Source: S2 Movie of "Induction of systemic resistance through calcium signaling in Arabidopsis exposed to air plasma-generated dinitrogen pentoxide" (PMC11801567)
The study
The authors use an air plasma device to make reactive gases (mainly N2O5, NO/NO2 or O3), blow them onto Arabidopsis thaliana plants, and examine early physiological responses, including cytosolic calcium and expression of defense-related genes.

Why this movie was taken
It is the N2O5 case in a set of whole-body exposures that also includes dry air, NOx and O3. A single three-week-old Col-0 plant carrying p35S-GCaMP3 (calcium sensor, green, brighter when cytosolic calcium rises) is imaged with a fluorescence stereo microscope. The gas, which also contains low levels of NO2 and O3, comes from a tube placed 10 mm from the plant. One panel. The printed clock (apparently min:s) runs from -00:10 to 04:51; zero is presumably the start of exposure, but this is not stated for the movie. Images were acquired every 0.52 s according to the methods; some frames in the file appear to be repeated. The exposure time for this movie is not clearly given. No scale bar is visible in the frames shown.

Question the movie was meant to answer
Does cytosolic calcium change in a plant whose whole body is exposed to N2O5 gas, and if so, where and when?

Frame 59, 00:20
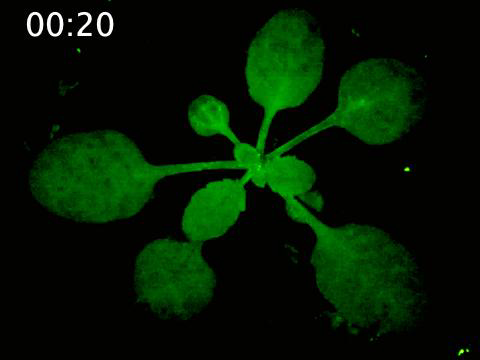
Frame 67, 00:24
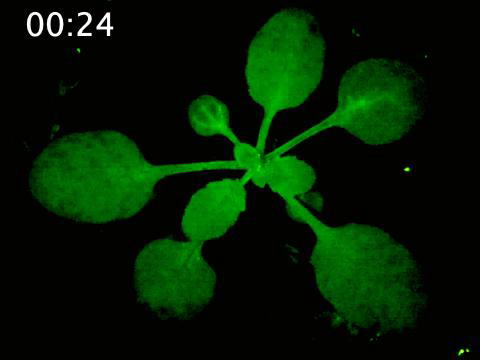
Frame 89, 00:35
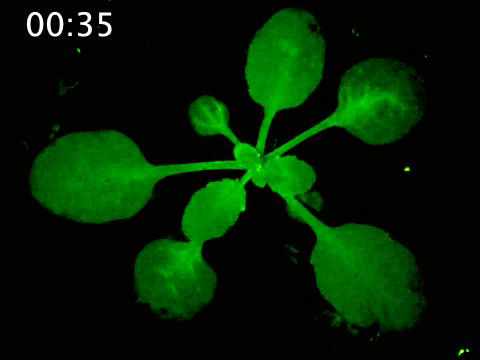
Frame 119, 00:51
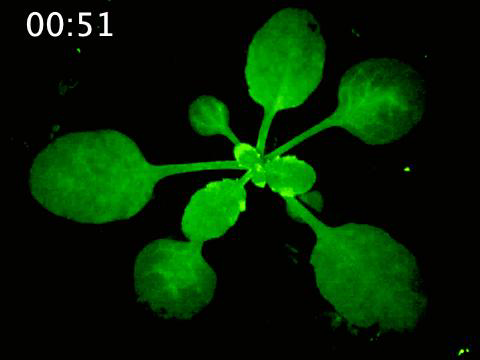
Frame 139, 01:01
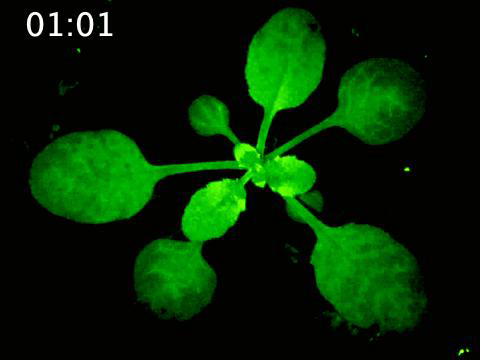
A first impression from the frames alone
Organs that ran their first calcium transient on different schedules start a second rise within a fairly narrow window. Seen: the first rise was staggered, with cotyledons leading by seconds and already falling by 00:17-00:24 while mature blades were still rising. The second rise begins in many organs between about 00:35 and 00:51: the falling cotyledons turn up, the outer edge of the smallest leaf and a tooth of the expanding leaf brighten, and then the bases of the largest and upright leaves rise. Inference: if each organ oscillated on its own clock, the early organs should repeat first by a similar lead. Clustered onsets suggest a shared trigger, such as a change in gas flow (including gas-off), a systemic signal, or a delayed chemical step such as acid or nitrate reaching a threshold. The exposure time is not clearly given, so an off-response is a real possibility.

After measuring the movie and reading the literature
Second calcium rise is real, but not synchronised
In one Arabidopsis plant exposed to N2O5 gas, most organs show a second calcium rise, but it is spread over about 30 seconds and roughly keeps the order of the first rise, so it does not look like one simultaneous trigger; what causes it was not tested.

The first reader saw organs that answered N2O5 at different times apparently restarting together. The second rise is real; the togetherness is not.

Traces show it in 16 of 17 regions, 9 of 10 organs, of one plant. Cotyledons spike, dip and rebound; young leaves and large blades climb, pause and climb again. One round leaf restarts weakly and the other hardly at all. Spot-checked frames are laterally stable.

First onsets lie between 6.5 and 13.2 s, second onsets between 23 and 54 s, and only 9 of 16 fall in the claimed 35-51 s window. Two matched measures, including 910 blocks, also find the second rise more dispersed. Rank order is partly preserved (0.79 over regions, 0.45 over blocks). This meets the reader's own refutation condition, and variable intervals exclude a fixed clock. A brightness fluctuation near 41-45 s helped onsets look simultaneous. A separate plant-wide change near 9-11 s, of unresolved origin, may make tangent-based first onsets look too uniform; half-rise times, mostly later, still give the same conclusion.

The cause is untested: gas times are not marked and nothing was perturbed. I lean narrowly towards a relayed signal in young leaves (45%). In the local-exposure movie, 2 of 2 young leaves not directly exposed show the same step, pause and second climb at 40-41 s, against 40 s in the exposed expanding leaf. In the upright leaf the second rise travels base to tip at about 270 um/s, near the paper's 200 um/s and inside known vascular speeds.

Several measurements go against that. Strong base-to-tip order appears in only 1 of 5 leaves and is reversed in 2; in all 5 the second gradient has the same sign as the first, which suits a two-step response intrinsic to the tissue and stretched by sensitivity (38%). Mature unexposed leaves and the cotyledon in the local movie lack a matching second rise. Light jumps, possible leakage, hand-set plateau windows and an assumed common clock zero weaken the young-leaf match. Gas-off is unlikely but not excluded. NOx shows no clear second rise in 7 regions; ozone and air were judged by eye.

The source paper plots the shoulder in its average curve and labels two phases in an unexposed leaf, so what remains new is the staggered organ timing after whole-body exposure. Marking gas-off on the clock, varying exposure length and using glr3.3 glr3.6 plants would separate the explanations.

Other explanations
1. Two-step response intrinsic to the tissue, stretched by local dose or sensitivity (about 38%). For: order kept (0.79 regions, 0.45 blocks), same gradient sign for both rises in 5 of 5 leaves, later organs mostly have longer intervals, and another volatile recruits guard cells, then mesophyll, then epidermis. Against: 2 of 2 young unexposed leaves in S5 run nearly the same two steps, unless gas leaked.
2. Gas-off or flow response (about 8%). For: the N2O5 exposures stated for other assays are mostly 30 s; cotyledons rebound at 23-27 s and some others start at 34-35 s. Against: onsets stretch over 30 s, and the earliest precede 30 s. Leaf-motion test gave no gas-off mark, so it is not excluded; S5 had a gas-off too.
3. Delayed acid or nitrate threshold (about 5%). Against: unexposed young leaves match; nitrate or nitrite alone at plasma-water doses gave no calcium change. Not tested here.
4. Flicker or another optical cause, or none of these (about 4%). Flicker of 2-4% is too small for the second rise but does disturb timing.

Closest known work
PMC11801567 (source, opened): nearest. It already shows two propagation phases in leaves not exposed to N2O5, and plots a shoulder after whole-body exposure. Left as new: organ-by-organ timing showing that the whole-body second rise is staggered, not synchronous.
PMC9586480 (passages read): systemic calcium waves have a fast vascular phase (about 100-500 um/s) and a slower distal one; same speed range as the upright leaf, different stimulus.
PMC10582025 (passages read): a leaf volatile raises calcium tip to base and cell type by cell type, without spread to an isolated distal leaf; supports the tissue-intrinsic rival.
PMC8622995 (passages read): plasma-activated water gives rapid sustained calcium rises in seedlings; no organ timing.
PMC9231731 (seen in search, a check, not opened): N2O5 and immunity.

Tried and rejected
Synchronous shared trigger as inferred from clustering: rejected, second onsets are more spread than first on every measure used. Fixed-interval oscillator: rejected, intervals 17-41 s. Lateral drift: rejected at spot-checked frames. Leaf motion as a gas-off clock: uninformative, centroids follow brightness. First onset table discarded: its flicker filter acted on the 9-11 s change, which may be real signal, and its search window was too wide. First S5 fit for young leaves picked the wrong plateau and was replaced in a check. Checks failed with code errors. Searches for a biphasic ozone response found no direct match.

